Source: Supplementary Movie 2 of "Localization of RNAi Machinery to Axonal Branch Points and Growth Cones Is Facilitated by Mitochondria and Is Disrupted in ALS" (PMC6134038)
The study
The authors ask how microRNAs and RNA-silencing proteins are carried and positioned along motor neuron axons, using primary motor neurons from E12.5 mouse embryos, from wild-type animals and from an ALS model (mutant SOD1). For live imaging, neurons grow in microfluidic chambers that separate cell bodies from axons, and a fluorescent microRNA mimic is transfected on the cell-body side.

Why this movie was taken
To view the microRNA together with acidic compartments (which can include endosomes and lysosomes) in a living axon. Red is miR-124-Cy3, a synthetic miR-124 mimic; green is LysoTracker, a dye for acidic compartments; red and green overlapping appear yellow. Single two-colour overlay panel, spinning-disc confocal, 100 frames 3 s apart, with a printed clock from 0 to 297 s. An arrow added by the authors points to a particle of interest. The genotype (probably wild type), the direction of the cell body and the length of the white scale bar are not stated for this movie (10 µm in the related figure).

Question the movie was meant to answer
How do the miR-124-Cy3 particles and the acidic compartments behave over time in the axon, and how do their positions relate?

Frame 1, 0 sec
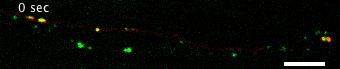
A motor neuron axon depends on long-range transport because its RNA, and most of its protein, is made in the cell body; axons also translate some proteins locally (PMC8617040), which is where a delivered microRNA could act. Kinesins carry cargo outward along microtubules and dynein carries it back. Endosomes and lysosomes use these motors, and in other neurons RNA granules have been found to travel attached to such organelles (PMC6890474, PMC6333918). Here miR-124-Cy3, loaded at the cell-body side, reports where the mimic is, while LysoTracker reports compartments with an acidic lumen. The test is whether the two move as one unit, since a single overlap could be chance.

At the start, the mimic has already entered this axon: a faint Cy3 trace follows its course, and most of the bright signal is packed into a few discrete puncta. One compact particle on the axon carries both signals almost completely superimposed, with a weaker double-labelled spot further along. Larger clusters near both ends of the field also contain both labels, only partly overlapping, so they may be neighbouring organelles. Several acidic compartments show no detectable mimic; many lie off the traced axon, probably in adjacent neurites. Association is therefore selective. Overlap at this resolution cannot tell mimic riding on an organelle's surface from mimic trapped inside after transfection, and motion cannot yet be judged.

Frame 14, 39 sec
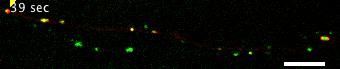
Motors are now carrying miR-124 mimic and an acidic compartment along the axon as one unit, making chance overlap unlikely for this particle. The compact double-labelled particle keeps both signals as it advances about 7 µm in the first 18 s (roughly 0.4 µm/s if the bar is 10 µm), then halts by about 21 s and holds its place to 39 s. That speed and directedness fit microtubule motors rather than diffusion; the pause could reflect motor detachment, opposing motors or a local obstacle. The weaker double-labelled spot ahead also runs on, at roughly 0.6–0.9 µm/s, until it fades from view near 15 s.

Another double-labelled particle, first seen beyond the cluster nearest the arrow at 12 s, appears to overtake the paused one between 30 and 36 s, so the track remains passable and each cargo is regulated separately. It shows Cy3 ahead when fast and both signals together when slow. All three travel away from the arrowed end, but without knowing the cell body's side, kinesin and dynein cannot be distinguished. The large acidic clusters and the double-labelled cluster at the far end stay put, so carrying mimic does not guarantee movement. The authors' arrow now marks a mimic-rich, partly LysoTracker-positive particle entering view.

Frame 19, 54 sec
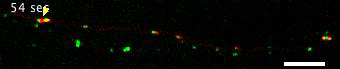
The axon is now moving mimic and acidic compartments in both directions, stop-and-go. The arrowed particle advances about 8 µm in 15 s (roughly 0.5 µm/s, assuming a 10 µm bar), slowing near 48 s, then reaching the stationary double-labelled cluster; docking or passing is still undecided. The paused double-labelled particle restarts with both signals, so it had not permanently lost motor engagement. A double-labelled spot farther along travels the opposite way and meets an oncoming particle near 48 s; one spot emerges still moving and one stalls, though which is which is unclear. Opposite motors are probably both active here.

An acidic compartment without detectable mimic runs fastest, about 0.8 µm/s, so organelle transport does not require mimic cargo. The arrowed particle's signals coincide when it is slow and separate, Cy3 leading, when it is fast: probably a lag between channel exposures, so I would revise "partly LysoTracker-positive" to substantially double-labelled.

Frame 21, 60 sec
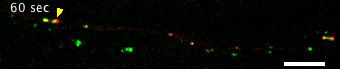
The arrowed miR-124 carrier passes the stationary double-labelled cluster rather than docking for long, settling the question left open at 54 s. The two merge at 57 s; by 60 s a Cy3-rich particle is beyond the cluster, its LysoTracker signal just behind, while a double-labelled spot remains at the cluster's original place. The carrier covers about 3.5 µm in 6 s (roughly 0.6 µm/s with a 10 µm bar), so its motors probably stayed engaged, perhaps on another microtubule or side-stepping the obstacle. The brief overlap cannot exclude some exchange.

Two double-labelled particles farther along also advance. One keeps roughly 0.6 µm/s; the other slows sharply after 57 s, and its signals coincide again, supporting the exposure-lag interpretation. Ahead of them, an acidic compartment without detectable mimic closes on a faint double-labelled spot that travelled the opposite way and has now almost stopped. Neighbouring cargoes thus start and stop individually, suggesting control at each organelle rather than axon-wide.

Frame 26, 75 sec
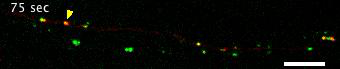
The arrowed miR-124 carrier falls into a hesitant phase: its motors still hold it on the track but make little headway. It slows after 63 s, scarcely advances until 72 s, then edges on, covering only about 2.5 µm in 15 s (10 µm bar assumed). Near 69 s its Cy3 lies behind the acidic signal instead of ahead. That could be a short backward step, as in opposing-motor tug-of-war, but an acidic compartment appears to pass it then and would mimic the effect.

Both double-labelled particles farther along keep their two signals while advancing about 7 µm. One stalls near 66 s, restarts, and crosses the faint oppositely directed spot, which then resumes its own direction. The mimic-free acidic compartment also gets past that spot and continues at roughly 0.7 µm/s. Crossing cargoes therefore do not block one another, and the arrowed carrier's slowdown is probably local, while the stationary double-labelled clusters remain in place.

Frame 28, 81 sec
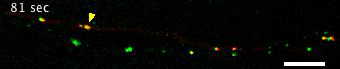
The arrowed carrier's hesitation ends and its motors return to fast, sustained runs, so it had kept its ability to move. It covers about 5.5 µm in 6 s (0.9 µm/s, assuming a 10 µm bar), Cy3 leading at 78 s. By 81 s it has reached a weaker double-labelled spot waiting ahead. A faint spot now trails it, either that spot moving backward or material the carrier left behind; its better-overlapped signals could reflect braking or two merged organelles.

Farther along, one double-labelled particle holds roughly 0.75 µm/s, while the one ahead slows as it meets a faint mimic spot beside a stationary acidic compartment. A mimic-free acidic compartment speeds up to about 1.1 µm/s.

The oppositely directed spot accelerates sharply after 78 s but follows a path about 2.5 µm from the traced axon. I would therefore weaken my earlier claim of bidirectional traffic within one axon: that spot may occupy a neighbouring neurite or branch.

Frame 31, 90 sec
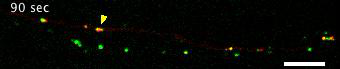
The arrowed carrier stalls again, then restarts, so its fast phase was only a short burst. It makes no net headway until 84 s while almost touching the weaker mimic spot, then advances about 3 µm by 90 s (near 0.5 µm/s, 10 µm bar assumed). Its two labels stay together, with Cy3 ahead at 87 s. The weaker spot creeps forward about 1 µm after 84 s, back to where the waiting spot had stood. A waiting cargo that stepped back and then recovered would look like this, but so would a part of the carrier left behind; two cargoes pausing together and then separating fits better than complete merging.

Farther along, one double-labelled particle slows beside the stationary acidic compartment, while the fainter one ahead leaves it at up to about 0.9 µm/s.

Off the traced axon, a mimic-free acidic structure separates in two: one part stays, the other runs the opposite way at about 1.2 µm/s or faster, then slows. These are probably adjacent organelles parting, though fission is possible. The double-labelled spot on this path also steps that way, strengthening the case for a neighbouring neurite.

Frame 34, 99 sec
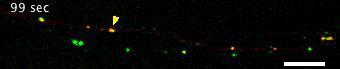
Traffic on the traced axon itself now runs in both directions. A faint mimic-positive spot leaves the paused double-labelled particle farther along and runs back around the axon's bend, at about 1.2 µm/s at first and under 0.5 µm/s by 99 s (10 µm bar assumed). This restores the bidirectional claim I had weakened, and suggests kinesin and dynein both work here.

The arrowed miR-124 carrier makes no net headway until 93 s, when its Cy3 lies behind its acidic signal. It then advances about 3 µm, Cy3 ahead at 96 s and both labels nearly together at 99 s. No acidic organelle passes it this time, so a small backward step between exposures is likely, consistent with opposing motors sharing one cargo.

Farther along, both double-labelled particles stall, one beside a faint acidic spot. Off the axon, the separated mimic-free acidic part runs back about 5 µm to a larger acidic cluster; contact is visible, fusion is not.

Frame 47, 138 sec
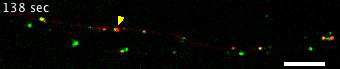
The arrowed miR-124 carrier goes through its longest stall yet, about 36 s, with both labels superimposed, so a stopped carrier can hold mimic and acidic organelle together. By 138 s it edges on about 1 µm, Cy3 leading. A fainter double-labelled particle emerges just ahead by 105 s, pauses from 111 to 126 s, then resumes. It may have been hidden against the carrier, which makes my backward step at 93 s less certain. The weaker mimic spot behind closes in and slows too, suggesting a local snag that not every cargo feels.

Nearer the end the carrier came from, the bright double-labelled body, almost stationary until now, advances about 2 µm between 114 and 126 s, then turns and goes back about 2 µm by 138 s (near 0.15 µm/s, 10 µm bar assumed), both signals together. One mimic-bearing organelle has therefore probably used both motor directions, although another acidic signal meets it at 120–123 s and could have changed its make-up.

Farther along, one double-labelled particle advances about 6 µm, then stalls after 126 s; the one ahead reaches a resting acidic compartment by 120 s and is then lost.

Off the traced axon, a mimic-free acidic compartment leaves the larger cluster, arguing against fusion there. A weakly mimic-positive one probably accelerates the opposite way to about 1.5 µm/s, its Cy3 on the leading side for that direction too, supporting the exposure lag.

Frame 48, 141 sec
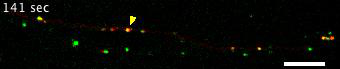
The arrowed miR-124 carrier breaks out of its long stall, its motors re-engaging strongly enough to carry mimic and acidic organelle about 3 µm in 3 s (roughly 0.9 µm/s, 10 µm bar assumed). Its labels overlap better than at 138 s, with Cy3 only slightly ahead, so it may already be slowing when imaged. The weaker mimic spot that had been held just behind it advances about 2 µm in the same interval; near-simultaneous release fits the shared local snag suspected earlier, although each could have restarted independently. A second weak double-labelled spot comes up from farther back by about 3 µm, but it was already running before the carrier moved, so it is not part of that release. The fainter particle just ahead can no longer be identified confidently: it may have run to the next spot or be lost in the carrier's glow. Farther along, two double-labelled particles remain stalled, so the restart is not axon-wide.

Off the traced axon, the weakly mimic-positive organelle leaves the resting acidic compartment behind and continues the opposite way at about 1.4 µm/s, Cy3 still leading. Their contact was therefore a passing encounter rather than lasting docking or fusion.

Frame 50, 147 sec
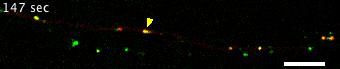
The arrowed miR-124 carrier's breakaway lasts one more step, then it brakes at a double-labelled spot that was almost stationary ahead of it. Its Cy3 advances nearly 3 µm by 144 s (about 0.9 µm/s, 10 µm bar assumed) with the acidic signal trailing by over 1 µm, then only about 1.3 µm by 147 s, when both labels coincide and carrier and spot form one short streak. Whether they dock or merely overlap cannot be told yet; the carrier's earlier contacts were passing ones. Behind it, the two weaker mimic spots become one by 144 s: the rear one has probably caught up, though it may have faded. The survivor creeps on with its acidic signal trailing.

Off the axon, the weakly mimic-positive organelle stops after about 2 µm, and its previously separated labels superimpose. Separation in motion and overlap at rest, now for both directions, strongly favour exposure lag over mimic detaching from the organelle. Farther along the axon, the two double-labelled particles remain essentially stalled.

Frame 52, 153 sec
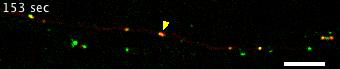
The arrowed miR-124 carrier leaves its contact with the double-labelled spot after only a brief slowdown, so lasting docking there is unlikely. Its Cy3 advances about 1.6 µm by 150 s, with the acidic signal trailing, then about 2.3 µm by 153 s (near 0.75 µm/s, 10 µm bar assumed), when both labels largely overlap. Unlike earlier passings, no spot is clearly left at the meeting point. The two may now be travelling together, or the spot may have moved on or faded; fusion cannot be judged. The weaker mimic spot behind follows more slowly, regaining overlap by 153 s.

The bright double-labelled particle that turned around at 126 s keeps going the opposite way, about 1.3 µm more, while a faint double-labelled neighbour stays at its old place, so this is not drift. Its slow, steady progress adds to the evidence for two-way transport.

Off the axon, the weakly mimic-positive organelle's stop proves a pause: after 150 s it runs about 3 µm toward the larger acidic cluster, Cy3 leading again. The two double-labelled particles farther along remain stalled.

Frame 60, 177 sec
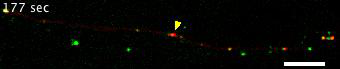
Traffic on the axon clearly runs both ways with mimic and acidic organelle together. The bright double-labelled particle that turned at 126 s, until now moving slowly, breaks into a faster opposite-directed run after 162 s. It follows the axon's course for about 6 µm over this interval, at up to 0.8 µm/s (10 µm bar assumed), while its faint neighbour stays put. Both motor directions therefore probably serve double-labelled cargo.

The arrowed carrier stalls again until 174 s, labels largely superimposed, then advances about 2 µm, Cy3 leading. The weaker mimic spot behind runs to within 4 µm of it by 168 s. At 171 s an acidic signal touches the carrier's rear with a dim double-labelled spot about 2 µm behind it, and by 174 s only a faint double-labelled spot remains, 3 µm further back. The weaker cargo may have reached the carrier, or turned back beside it. Farther along, one double-labelled particle restarts after 162 s in bursts near 0.6–0.85 µm/s; its neighbour remains stalled.

Off the axon, the weakly mimic-positive organelle overlaps the larger acidic cluster at 156 s, and a similar one is already beyond it at 159 s, favouring passage over fusion.

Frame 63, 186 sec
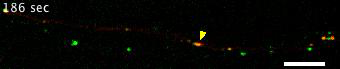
The arrowed miR-124 carrier enters its longest sustained run since its stall at 153–174 s, its motors taking mimic and acidic organelle about 6.5 µm around the axon's bend in 9 s (near 0.75 µm/s, 10 µm bar assumed). Both labels now overlap substantially while it travels, Cy3 only edging ahead, which is less separation than the exposure lag alone would predict at this speed. Its motion may be jerky between exposures, or a faint spot it reaches by 180 s may add signal. Two faint spots lie behind it by 186 s, one near that meeting point, suggesting passage.

Farther along, the restarted double-labelled particle bursts to about 1.3 µm/s, then brakes as it passes a mimic-free acidic compartment, its labels superimposing again. Its neighbour remains stalled.

Behind the carrier, a faint double-labelled spot moves about 2.5 µm the opposite way, with a pause. This keeps reversal of the lost mimic spot possible, though an oncoming particle could have crossed the carrier instead.

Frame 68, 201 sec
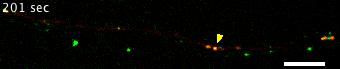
The arrowed miR-124 carrier brakes, then resolves into two double-labelled particles, so at least part of its brightness probably came from two cargoes travelling together. It makes almost no headway until 192 s, then creeps about 1 µm per 3 s frame (10 µm bar assumed). It is already elongated at 189 s, and by 192 s a smaller double-labelled body shows at its leading side. By 201 s two spots lie nearly 2 µm apart, and the authors' arrow follows the leading one. Companions separating fits the contact at 147–153 s that left no spot behind, though fission remains possible. It may also explain the unexpectedly good overlap at 186 s. Each daughter spot keeps mimic and acidic signal.

Just ahead, the long-stalled double-labelled particle restarts after 195 s at about 0.25–0.3 µm/s, so its motors were still usable. The other one reaches the stationary cluster at the far end by about 198 s, and that cluster's near side broadens; docking or passing is undecided.

Behind the carrier, the oppositely directed double-labelled spot creeps on another 2 µm, so two-way traffic persists.

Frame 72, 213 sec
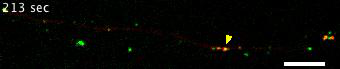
The arrowed miR-124 carrier and its companion now travel independently, each starting and stopping on its own. The carrier pulls ahead by about 2 µm by 207 s (10 µm bar assumed), opening the gap to nearly 3 µm, then stalls with its Cy3 behind the acidic signal at 213 s. The companion follows and closes in. It shows two spots at 204 s, a streak at 207–210 s, then Cy3 ahead of a separate acidic spot, so it is probably two organelles, and the earlier bright carrier at least three. Exposure lag could explain only part of that.

The double-labelled spot ahead nearly stalls again. Nothing is seen leaving the far cluster, which fits docking or a pause. The oppositely directed spot pauses until 207 s, then speeds up to about 0.55 µm/s.

A mimic-free acidic compartment, probably one organelle, runs the carrier's way at about 2 µm/s, the fastest yet. It runs mostly over 1 µm beside the traced axon, perhaps in a neighbouring neurite.

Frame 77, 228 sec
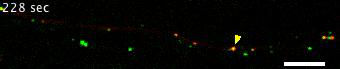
The companion cargo that followed the arrowed carrier reverses, a faster turn than the one nearer the arrow's origin at 126 s and further evidence that a miR-124-bearing organelle can use both motor directions. After 213 s its two mimic- and acidic-signal-bearing spots run back around the axon's bend and separate. The first covers about 9 µm in 15 s (10 µm bar assumed), reaching 0.85 µm/s; the second stalls near 222 s, jumps about 4 µm, then stalls again. No spot remains where the companion was, so reversal fits better than crossing by oncoming cargo. Kinesin and dynein are probably both available to it, with their balance switching, though neither motor is labelled.

The carrier advances only about 2 µm, its labels mostly superimposed after 216 s. The double-labelled spot ahead, hard to see at 219–222 s, has probably restarted and moved 3 µm by 228 s.

A spot appears beyond the far cluster at 219 s only, which weakens my docking reading. Beside the axon, several mimic-free acidic compartments run the carrier's way at about 1.2–1.6 µm/s.

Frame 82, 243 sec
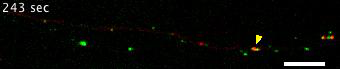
The arrowed miR-124 carrier breaks out of another slow phase, its motors again winning traction. It gains barely 1.2 µm by 237 s, then about 1.7 and 2.4 µm in successive frames, reaching 0.8 µm/s (10 µm bar assumed). By 243 s it touches the double-labelled spot ahead, which had crept under 1 µm. At 240 s its acidic signal is weak; a faint one about 2 µm behind could be its own or a mimic-free compartment approaching from behind.

The two reversed companion cargoes lose momentum. One dims and stalls; the other apparently turns again, moving about 2 µm the carrier's way by 237 s, suggesting unstable motor balance. It is now nearly Cy3-only even while resting, which exposure lag cannot explain. Its acidic partner may have separated, lost acidity or left focus, or another particle may have replaced it.

Mostly beside the axon, a mimic-free acidic compartment runs about 30 µm without pausing, at 1.7–2.3 µm/s, so the stalls are cargo-specific.

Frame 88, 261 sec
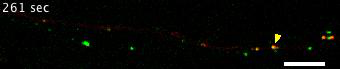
The arrowed miR-124 carrier passes another double-labelled cargo, so the contact at 243 s was not lasting docking. The two stay pressed together until 249 s; then a bright particle with Cy3 leading pulls out at about 0.6 µm/s (10 µm bar assumed), while a double-labelled spot remains at the meeting place with a fainter one just behind it. That fainter spot could be a separate organelle or material shed by the carrier, and exchange during contact cannot be excluded. The carrier slows after 252 s, its labels overlapping again, and stalls from 255 to 258 s near a mimic-free acidic compartment, before gaining about 1 µm. Such stalls beside other organelles suggest crowding, but remain correlative.

Around the bend, the Cy3-rich companion steps roughly 1 µm forward, 2 µm back, then 1.5 µm forward, with almost no net progress. If it is one particle, this supports unstable motor balance. It then dims, with weak acidic signal again visible, so permanent loss of its acidic partner now seems less certain.

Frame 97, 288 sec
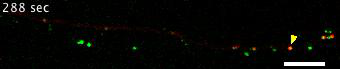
The arrowed miR-124 carrier loses momentum again, this time with no visible organelle touching it. It advances almost 2 µm by 264 s (10 µm bar assumed), Cy3 leading, and leaves the mimic-free acidic compartment behind. It then gains about 1 µm by 270 s and only about 1 µm more by 288 s. The nearest visible organelles are that faint acidic compartment, about 2.5 to 3.5 µm behind, and another about 5 µm ahead, which weakens my crowding explanation for stalls: motor detachment, opposing motors or an unlabelled obstacle remain possible. Both labels mostly overlap in this slow phase.

The Cy3-rich companion regains net progress the carrier's way, covering nearly 8 µm in bursts. It steps back about 1 µm after 276 s, then gains about 3 µm by 288 s, again fitting fluctuating motor balance. Acidic signal is clear on it at 282 s, further weakening permanent loss of its partner. The double-labelled spot between them stays essentially stalled.

Off the axon, the larger acidic cluster resolves into two bodies about 2 µm apart by 288 s; adjacent organelles separating or fission would look alike.

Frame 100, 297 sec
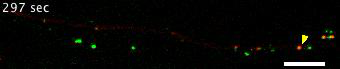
The arrowed miR-124 carrier ends the movie as it has travelled throughout, by short motor-driven steps. It slips back about 0.5 µm by 291 s (10 µm bar assumed) with both labels superimposed, so exposure lag cannot explain it. It then advances nearly 3 µm at about 0.4–0.5 µm/s, suggesting that opposing motors share this cargo. Its acidic signal is weak at 294 s but overlaps the mimic again at 297 s. The mimic-free acidic compartment ahead stays still and is not reached.

The double-labelled spot behind, long stalled, creeps about 1 µm the same way by 294 s, then stops. Nearer the end the carrier came from, a faint double-labelled spot runs about 2.4 µm the opposite way, mostly between 291 and 294 s, while its neighbour stays put: two-way traffic persists.

Off the axon, the two acidic bodies part to nearly 4 µm, then pause.

Over the recording, mimic repeatedly travels with acidic organelles, but many such organelles lack it. Whether it rides outside or inside them remains unresolved.

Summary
Motor neuron axons move cargo along microtubules, with kinesins driving outward and dynein driving back. Here miR-124-Cy3 mimic repeatedly shared moving particles with LysoTracker-positive acidic compartments. At 0–18 s a double-labelled particle advanced about 7 µm, keeping both signals. The arrowed carrier, in view by 39 s, passed a stationary double-labelled cluster at 57–60 s. From 39 to 297 s it covered about 72 µm (10 µm bar assumed), averaging 0.28 µm/s, because runs of 0.6–0.9 µm/s alternated with stalls (99–135, 153–174 s). It separated into at least two particles at 198–201 s, so it was probably composite. Two-way traffic appeared on the axon by 99 s. A bright double-labelled particle turned around at 126 s and ran about 9 µm the opposite way, slowly at first and faster after 162 s; companion cargo probably reversed after 213 s. Mimic-free acidic compartments, mostly beside the axon, reached about 2 µm/s, while clusters bearing both labels at the far end stayed put throughout. Neighbouring cargoes usually started and stopped individually, suggesting control at each organelle. Kinesin and dynein directions cannot be assigned.

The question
The movie answers partly. It clearly shows that many mimic particles and acidic compartments move, pause and restart together: 0–18 s, the arrowed carrier at 81, 147 and 213 s, and the turn and opposite-directed run at 126–177 s. Shared motion makes chance overlap unlikely. The association is selective, since many acidic compartments lack detectable mimic (0 and 297 s) and a mimic spot can briefly show little acidic signal (243 s). Small separations during runs, with overlap at rest and Cy3 leading in either direction, mostly fit sequential channel exposure. Unresolved are whether mimic sits on or inside the organelle, whether these are endosomes or lysosomes, whether endogenous miR-124 behaves alike, and, in one axon, how common this is.

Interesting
First, mimic-free acidic compartments ran up to 2.3 µm/s (228–243 s), whereas mimic carriers were slower and stalled more. They may be different organelle classes or have different motors. Confidence is low, as most ran beside the traced axon. Track both classes within single axons, with Rab7, LAMP1 and signalling-endosome markers.

Second, mimic carriers changed direction and partners. One double-labelled particle turned at 126 s; the arrowed composite separated at 201 s, and part of it probably reversed after 213 s. Organelles may be tethered and share motors, then part when motor balance shifts; fission is possible. Confidence is fairly good for the turn at 126 s, moderate for separation, lower for the later reversal. Use simultaneous two-channel, faster, super-resolution imaging with acute dynein or kinesin inhibition.

Third, the carrier often slowed or stalled beside other cargo (81, 147, 243 s) but left each time, and it also stalled with no visible contact (270–288 s). Crowding is therefore not enough. An unlabelled partner is one guess: in retinal ganglion cell axons, RNA-bearing late endosomes often pause on mitochondria (PMC6333918). Confidence is low, since mitochondria are not labelled here. Image mimic, acidic compartments and mitochondria together, with microtubule-end markers, and use photoconvertible organelle labels to test for exchange.

